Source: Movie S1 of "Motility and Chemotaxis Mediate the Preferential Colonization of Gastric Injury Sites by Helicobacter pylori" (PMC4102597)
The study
The authors use mouse models of stomach damage (acetic-acid ulcers and microscopic two-photon laser lesions) to study how H. pylori interacts with injured and uninjured gastric tissue. They compare wild-type bacteria (Sydney Strain 1, SS1) with mutants lacking motB (flagellar motor protein) or cheY (chemotaxis signalling protein).

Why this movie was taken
It is part of the basic description of the bacteria, in vitro, with no stomach tissue present. The text cites it for wild-type SS1; the caption itself does not name the strain. Live bacteria carrying a fluorescent dye (green; probably CMFDA or CFDA-SE, the exact dye is not stated) were placed in an uncoated µ-Slide chamber, probably in Brucella broth (pH not stated), on a heated stage at about 37 °C. Single panel, inverted fast-scan confocal microscope (Zeiss LSM 7 LIVE), 100 ms per frame, 200 frames; printed clock 0.00 to 19.90 s. Printed scale bar 2 µm (very short, lower right).

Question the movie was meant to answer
How do individual labelled bacteria behave over time in the chamber, and do they change position, speed or direction?

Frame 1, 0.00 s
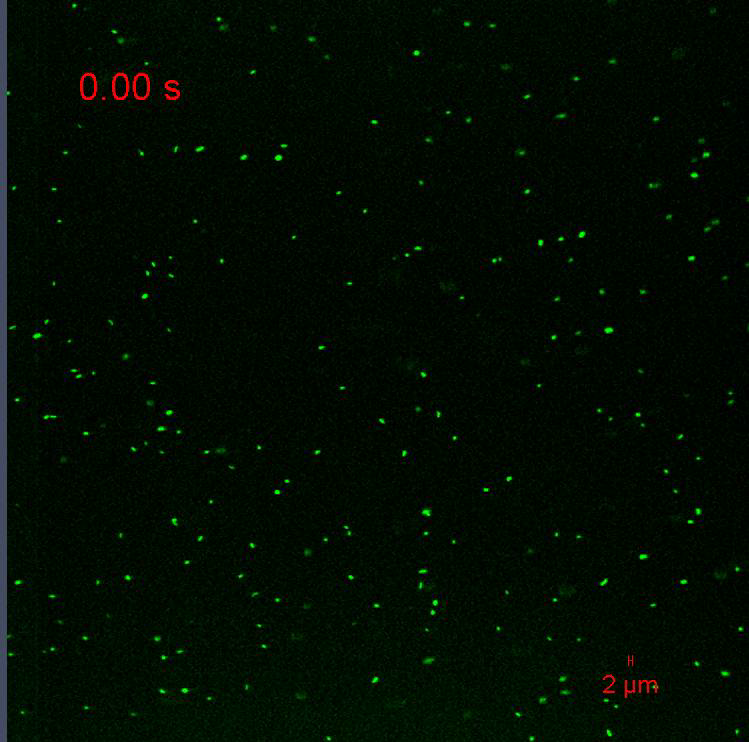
The system is a suspension of live *Helicobacter pylori*, a curved to helical rod. In the stomach it must swim through mucus to stay near the epithelium. Other work shows that a tuft of sheathed flagella at one pole drives the cell. Proton flow through the MotA/MotB stators turns the flagellar motors, and receptors acting through CheA and CheY change their rotation, so cells reverse or reorient. If the dye is a CFDA-type ester, bacterial esterases trap it in the cytoplasm. It then marks cell bodies, leaves flagella unseen and does not itself report swimming.

Without tissue, mucus or a deliberate gradient, the experiment probes the bacteria's baseline movement. Powered swimming should give sustained runs with individual headings, Brownian motion only jitter, and flow a shared drift.

At 0.00 s, well over a hundred bacteria are scattered through the field, mostly singly, with a few close neighbours but no large aggregates. Many appear as short rods a few micrometres long, pointing in varied directions. The rounder ones may be seen end-on or, less likely, be coccoid. Fainter, blurred cells probably lie above or below the focal plane, so the population occupies some depth. One frame cannot show which cells are swimming, drifting or stuck to the chamber floor.

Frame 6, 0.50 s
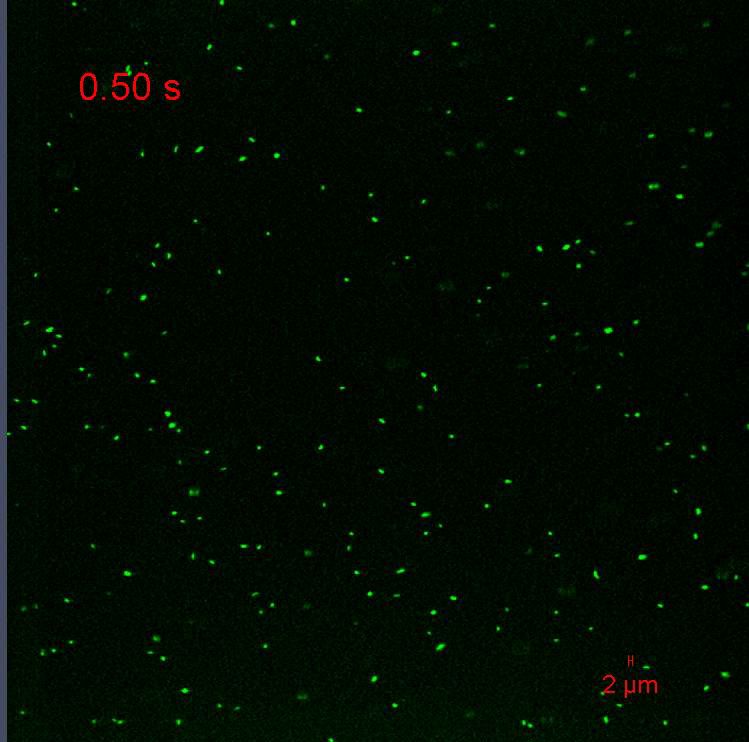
The bacteria are swimming under their own power. Neighbours hold their headings for the full half-second while going different ways: in one region, one cell glides almost straight sideways, another crosses it nearly at right angles, and a third goes the opposite way. Brownian jitter would not give such sustained paths, and flow would carry neighbours together, so rotating flagella are the likely motor. The faster cells cover roughly 8-15 µm, or about 15-30 µm/s, a rough figure because the scale bar is only a few pixels long.

Not every cell travels. Some keep their place among the moving ones, with little more than a small shift or pivot. They may be attached to the uncoated floor, paused or non-motile. The sideways swimmer dims as it goes, probably leaving the focal plane, so tracks can end without the cell stopping.

One runner bends gently, but I see no clear reversal in the cells I could follow, so these frames say little yet about CheY-dependent reorientation.

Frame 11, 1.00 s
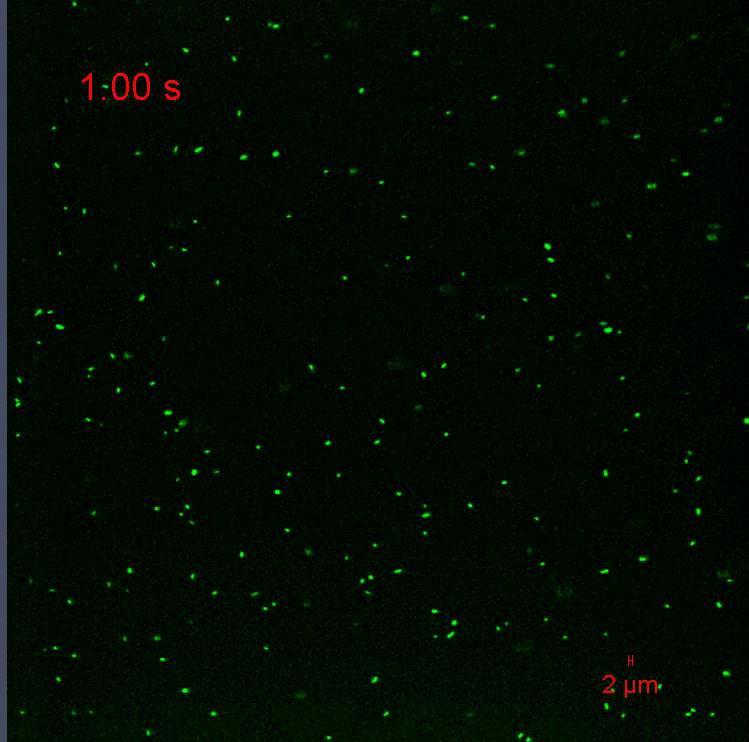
The bacteria keep swimming in smooth, sustained runs through all three dimensions. One cell near the upper group of stationary rods covers similar ground each tenth of a second, roughly 20 µm/s, as its path bends gently. Another goes faster, on a nearly straight line, then blurs. Such steady progress fits continuously rotating flagella. The gentle curving could come from rotational Brownian motion, body wobble or, near the floor, hydrodynamic drag.

Depth now has better support: one swimmer fades while still advancing, and another sharpens from a faint blur with little sideways travel, probably by swimming along the optical axis.

The stationary row holds position while swimmers move around it. Its leftmost rod pivots and dims, suggesting a loose or single-point tether, though Brownian turning is possible. Elsewhere a runner passes close to a near-stationary cell without stopping, so there is no sign of clumping there.

I still see no clear reversal, only gradual turns and some slowing. Half a second is too short to judge CheY-dependent switching.

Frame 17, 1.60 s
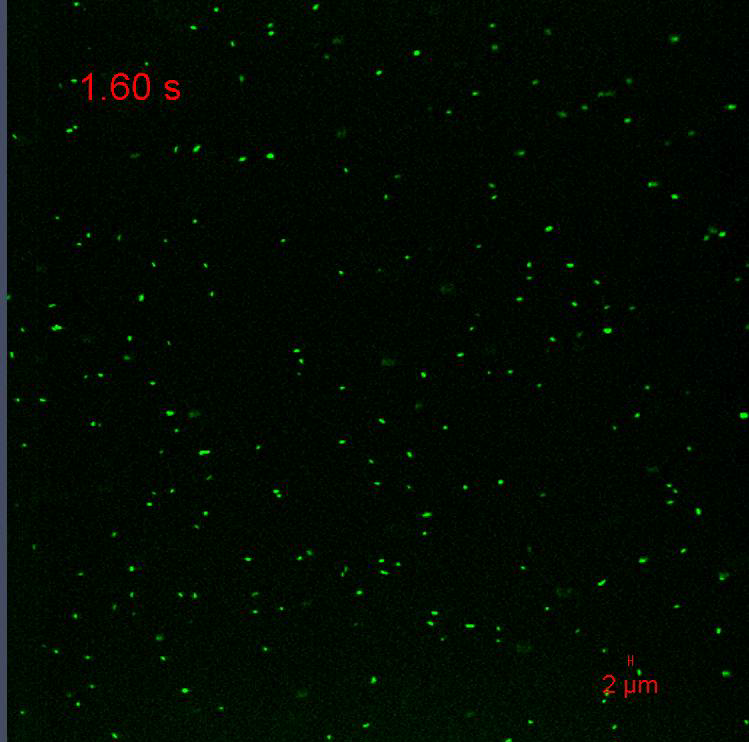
The swimmers now show where their curved paths probably come from. Nearly all runners with a clear bend turn clockwise as viewed: about forty turn more than 45° this way in 0.6 s, against only a handful the other way. One runner, heading sideways, swings around a nearly stationary neighbour through more than 90° in 0.6 s without stopping, and another bends from sideways to nearly perpendicular at roughly 25 µm/s. Rotational Brownian motion would turn cells equally both ways, so that explanation from my last note now looks weaker. A shared handedness fits swimming beside a surface: in *E. coli*, *H. pylori* (PMC7834020) and other flagellated bacteria, the flagella and counter-rotating body feel opposite sideways drag from the wall, which bends runs into circles. The floor is my guess, as the focal height is unknown.

Not all paths curl strongly: some slower cells move nearly straight, and one blurred cell sharpens as it swims steadily into focus. Cells pass close together without visibly clumping.

These turns are smooth arcs, with no clear backtracking among the cells I followed, so they need no CheY-driven motor switch.

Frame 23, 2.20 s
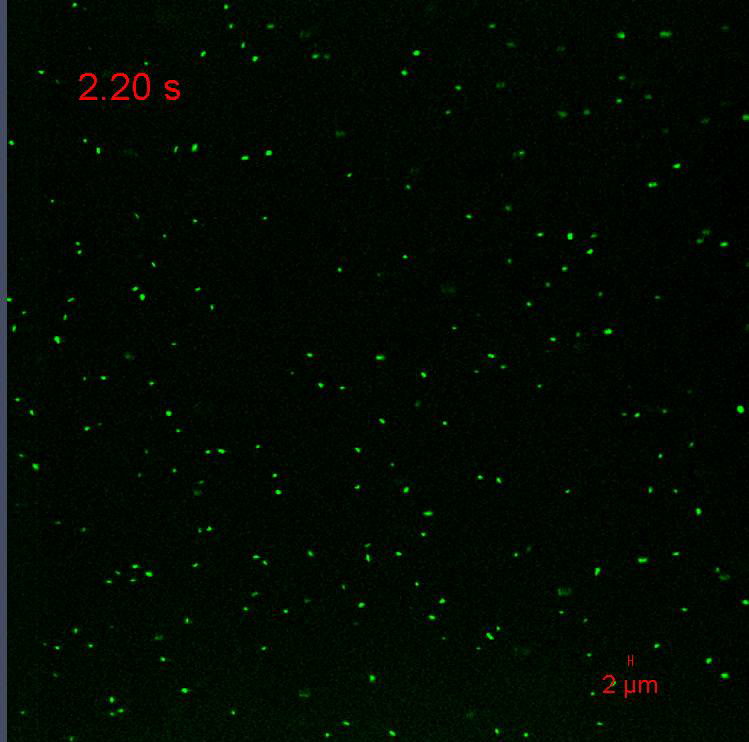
The swimmers' shared clockwise turning now holds across more cells, strengthening the idea that drag from a nearby wall bends their runs. Above the slower cells, one runner swings from straight ahead through nearly a right angle in 0.6 s, and at least four others curve the same way at roughly 10-30 µm/s. Radii differ widely, which could reflect distance from the wall, body shape or flagellar thrust. One cell appears to loop most of the way around, within less than about 10 µm, although it overlaps a slower cell at 2.0 s and the two could be confused. Such circling would keep a cell in one neighbourhood despite fast swimming.

One swimmer does change both speed and direction sharply. In the right half of the field, it runs at about 25 µm/s toward a large stationary rod, halts roughly 10 µm short of it for about 0.4 s while its body pivots clockwise by nearly a half-turn, then swims back at about 20 µm/s. Because the body turns, it probably leaves with the same pole in front, so this is a stop and turn rather than a plain flagellar reversal. A brief loss of thrust or of bundling could cause it.

Two pairs nearly merge in projection, then separate. The stationary row mostly only jitters or pivots; its leftmost rod is now almost out of focus. CheY-dependent switching remains unresolved.

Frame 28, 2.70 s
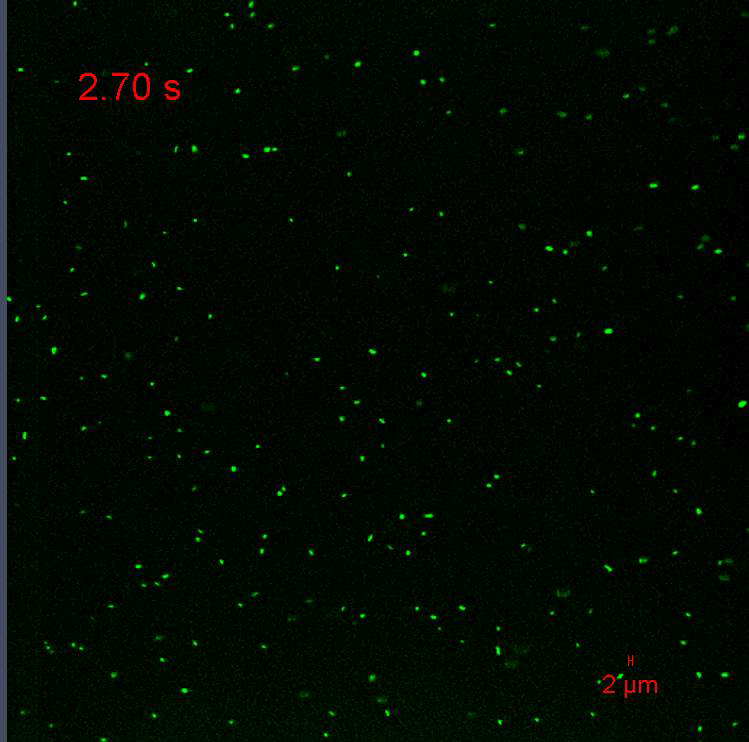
The bacteria keep swimming in sustained runs, and the clockwise bend extends to more cells without being universal. One swimmer turns through roughly a right angle within a few micrometres, ending beside a nearly stationary cell; at least three others arc the same way at about 15-20 µm/s. Yet one of the fastest, at roughly 30 µm/s, holds an almost straight line throughout. Wall drag could explain this mix if straight runners are farther from the surface, though body shape or flagellar geometry may differ too.

Two cells overlap in projection for about 0.2 s, then one moves off while the other stays close to where they met, so this encounter left no lasting attachment. Another swimmer slows almost to a stop without backing up, perhaps from weaker thrust or a turn into depth.

The row's leftmost rod has now faded from view, so my tether suggestion looks weaker: it probably pivoted or moved out of focus. I see no clear reversal, leaving CheY-dependent switching unresolved.

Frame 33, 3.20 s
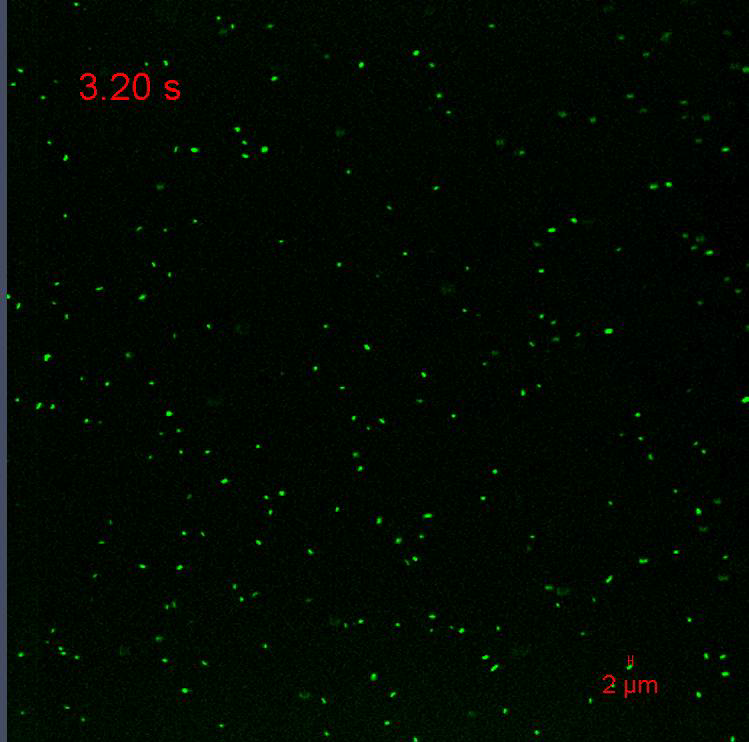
The swimmers' clockwise bending is now clearest in one faint rod, which makes a complete U-turn between slower neighbours. It runs forward, swings sideways and comes back along a parallel track in half a second, at about 25 µm/s, within a loop only about 5-6 µm wide. Its long axis turns with the path, so this is a continuous arc, not a back-up, and needs no CheY-driven motor reversal. Several other cells curve the same way, which keeps wall drag the leading explanation, although one runner holds a straight line at roughly 30 µm/s.

Another swimmer crosses the right-hand cell of the stationary row, overlaps it for about 0.1-0.2 s, emerges on the far side and bends away. It may have passed at a different depth.

Four of the row's original five cells remain, and a narrow rod, originally second, now marks its left end. The rod beside it pivots by roughly a right angle without moving off, which fits a loose tether or Brownian rotation, while the narrow rod keeps its angle and is probably attached.

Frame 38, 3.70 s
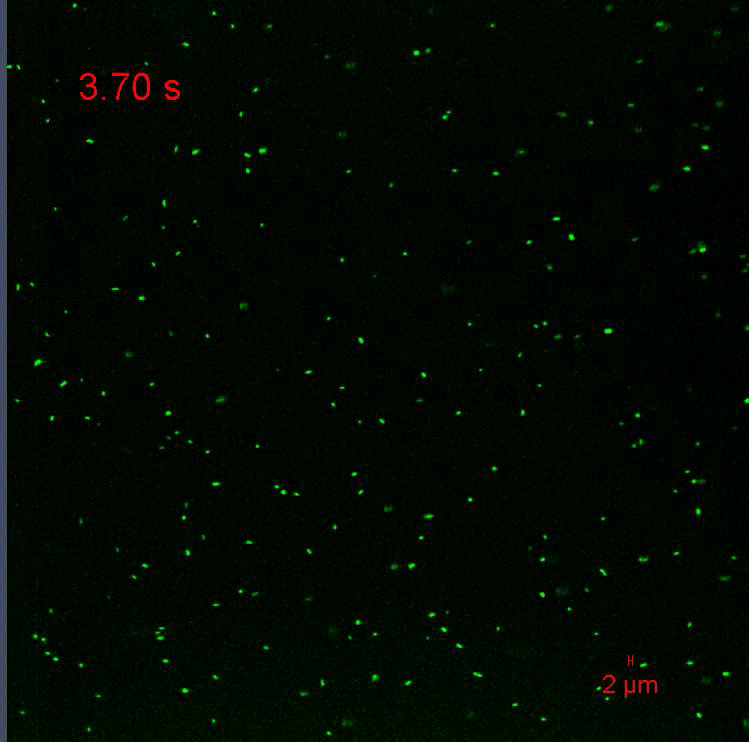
The bacteria keep powering individual runs, and two now pass head-on above the right-hand end of the stationary row. They overlap at about 3.30 s, then continue in opposite directions at about 20 and 27 µm/s. The faster one next overlaps a stationary cell at 3.50 s and leaves on its far side. Neither encounter captures a swimmer or visibly deflects it, so passage at slightly different depths is likely, and I see no sign of lasting adhesion.

Clockwise bending persists. Left of the row, one swimmer turns through nearly a right angle in 0.5 s at about 20 µm/s. A fainter, slower one swings round further, in an arc only a few micrometres across. Both are smooth curves without retracing, still consistent with wall drag and needing no CheY-driven reversal.

Below the row, another rod sharpens from a blur within 0.2 s while advancing at only about 10 µm/s in the plane. Part of its swimming was probably along the optical axis, so in-plane speed underestimates the speed of such cells.

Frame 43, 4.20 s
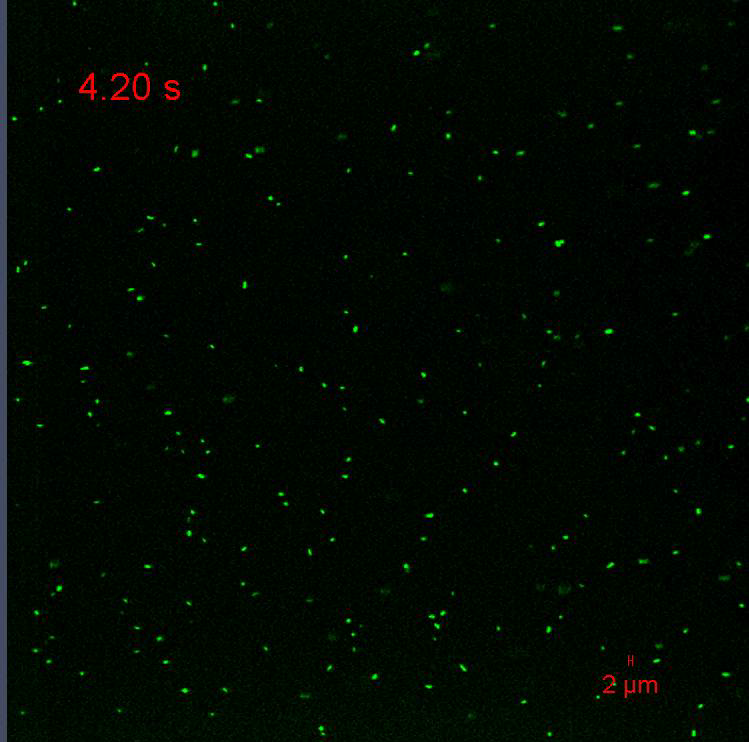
The swimmers' shared handedness now hints at what their motors are doing. Two runners above the row's right end pass closely, almost head-on, at about 3.90-4.00 s, then part as each bends clockwise, one dimming as it leaves focus. Below the row's left half, a faint rod makes a smooth clockwise U-turn about 6 µm wide at roughly 25 µm/s; three neighbours also curve clockwise. In polarly flagellated *Vibrio*, switching from forward to backward swimming near a wall flips the direction of curvature. If that holds here, these cells are probably all in the same motor mode, with no CheY-linked switch among those I followed.

Another rod sharpens from a blur while heading nearly straight at about 15 µm/s, and stays fairly straight once sharp, so being in focus does not guarantee tight curling.

The row's rightmost cell blurs and rounds almost in place, probably tilting or rising, which argues against it lying firmly stuck to the floor.

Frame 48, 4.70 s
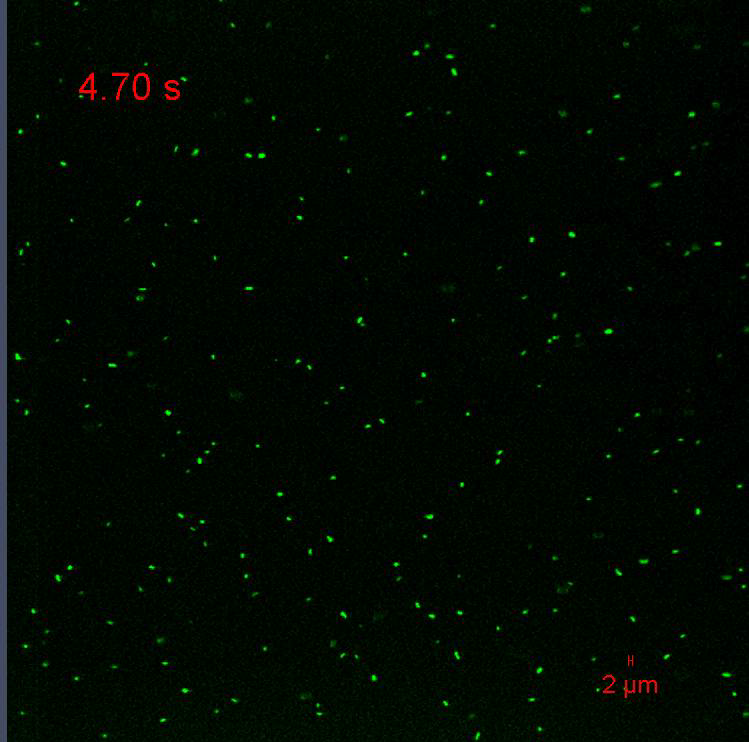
The swimmers keep circling clockwise, and one now gives the tightest clear example: right of the field's left-hand region, a rod turns through about 270° in 0.5 s, at roughly 14 µm/s, inside a loop only 3-4 µm wide. Its long axis rotates with its path, so propulsion continues throughout. Further left, a faint rod makes a clockwise U-turn at about 20 µm/s while its brighter neighbour bends through nearly a right angle.

One runner breaks the pattern. Below the row's right end, it passes close to another cell at about 4.30 s and bends gently counterclockwise by some 40° at about 30 µm/s, while that cell curves clockwise. It had already been bending counterclockwise for more than 2 s, so the pass did not cause the bend, and rotational diffusion is unlikely to hold one sign so long. My suggestion of a single shared motor mode was therefore too broad. In *H. pylori* near a surface, flagella-first swimming does curve counterclockwise, but it is the slower mode (PMC7834020). This cell is among the fastest here, so its reason for turning the other way is open. I see no back-up that would show a CheY-linked switch.

The row's rightmost cell sharpens again almost in place, so its blurring was a temporary tilt or depth change.

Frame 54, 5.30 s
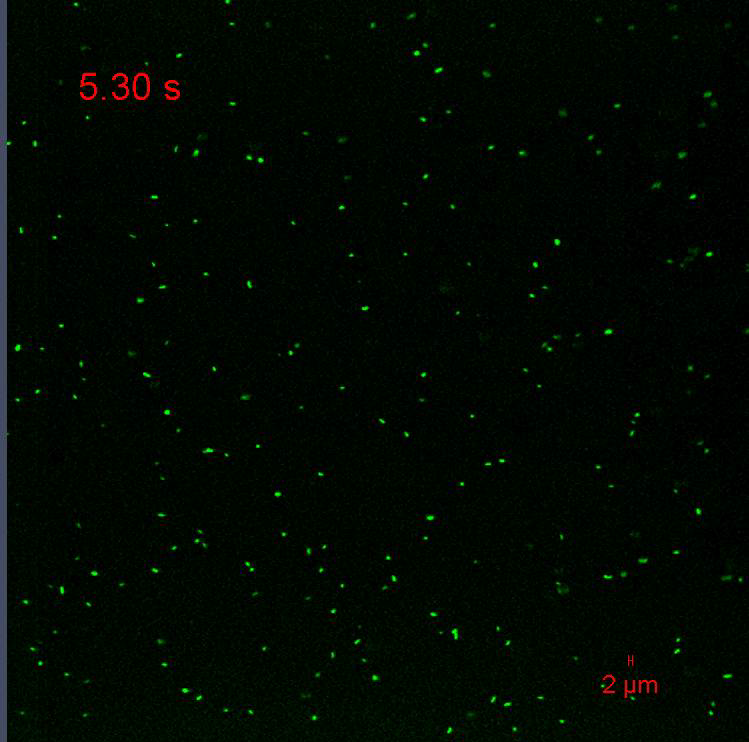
The swimmers' curving now looks like a lasting feature of each run. A rod below the stationary row makes nearly a full clockwise circle in 0.6 s, at roughly 15-20 µm/s, in a loop about 4 µm wide, its long axis turning with its path. It is probably the cell that made the tight loop in my last note. Steady thrust beside a wall would sustain such repeated circling, but a passing disturbance would not. Nearer the row, a faint rod makes another clockwise U-turn at about 25 µm/s.

The odd pair from my last note meets again at about 4.90 s, coming within about 4 µm, and each keeps its own handedness: one curls clockwise, the other runs on at roughly 30 µm/s, still bending slightly counterclockwise. Another cell, right of the field's centre, now completes a counterclockwise circle more than 20 µm wide, begun at about 0.6 s, at 16 µm/s around a clockwise circler. Opposite handedness thus belongs to particular cells and persists, which fits the opposite motor mode or a different body shape better than chance disturbance.

The row's right-hand pair shifts by up to about 2 µm, so those cells are not rigidly attached. I see no clear back-up, leaving CheY-dependent switching unresolved.

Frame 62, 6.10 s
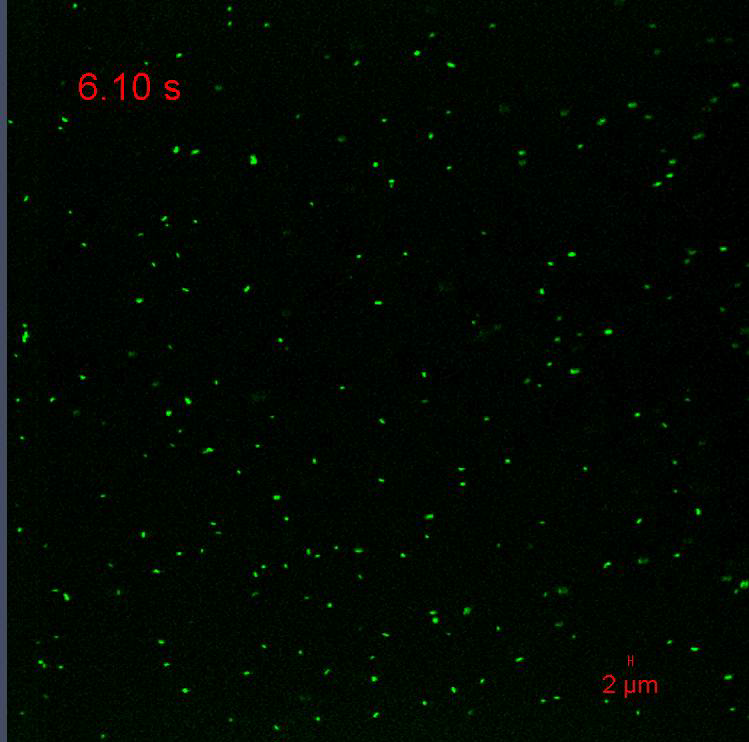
The swimmers now show circling that outlasts single loops. Below the stationary row, a rod completes a clockwise circle in about 0.8 s at roughly 14 µm/s, within about 4 µm, and returns almost to its starting point. It is probably the same cell that looped earlier, so its thrust keeps going while its net travel is nearly zero. To its left, a fainter cell makes most of a wider loop, about 6 µm across, at roughly 20 µm/s. Two neighbours bend clockwise and another runs nearly straight. Sustained wall drag remains the best explanation.

The row's right-hand pair closes a gap of about 4 µm and now touches or overlaps in projection. Brownian motion would usually cover less in this time, so weak swimming may contribute; whether they adhere is unknown. A blurred swimmer also slides from beside the second rod onto the leftmost one and overlaps it, probably at another depth at first.

I see no clear back-up that would indicate a CheY-linked switch.

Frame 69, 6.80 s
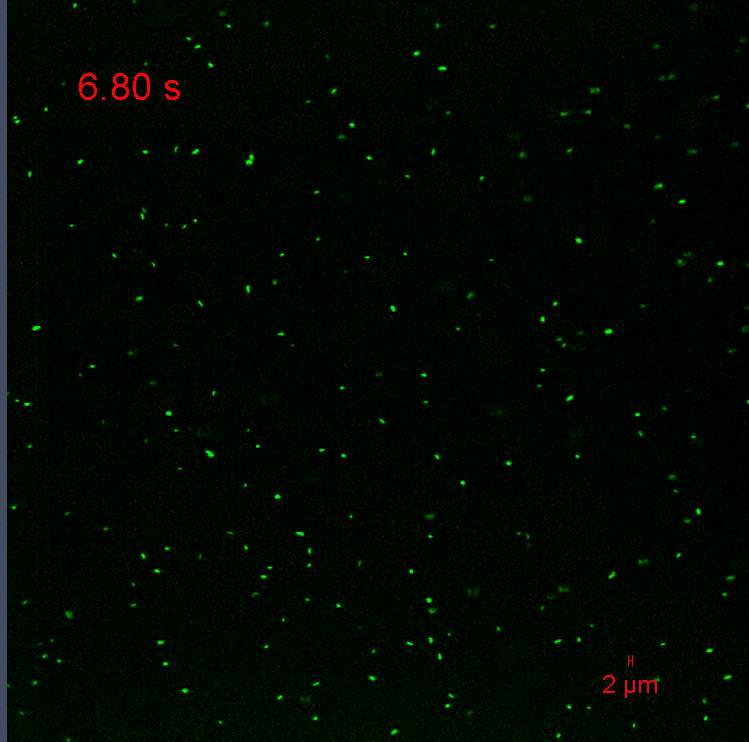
The bacteria now show their shared clockwise turning in a dense group at the upper right, where at least five neighbours arc the same way while heading in different directions. One bright rod swings from sideways through more than 180° in 0.7 s, at about 20 µm/s in a turn roughly 7 µm wide. A faint one curves the same way at nearly twice that speed. A common bend at such different headings and speeds rules out flow and again favours wall drag. Yet two others in the group, at about 15-20 µm/s, stay almost straight, so the turning remains uneven.

The swimmer that overlapped the stationary row's leftmost rod has apparently slid off its far side at about 15 µm/s, leaving that rod in place, so this encounter was passage without capture. The row's right-hand pair stays in contact, shifting slightly; adhesion is possible but unproven.

I see no clear back-up, so CheY-dependent switching remains unresolved.

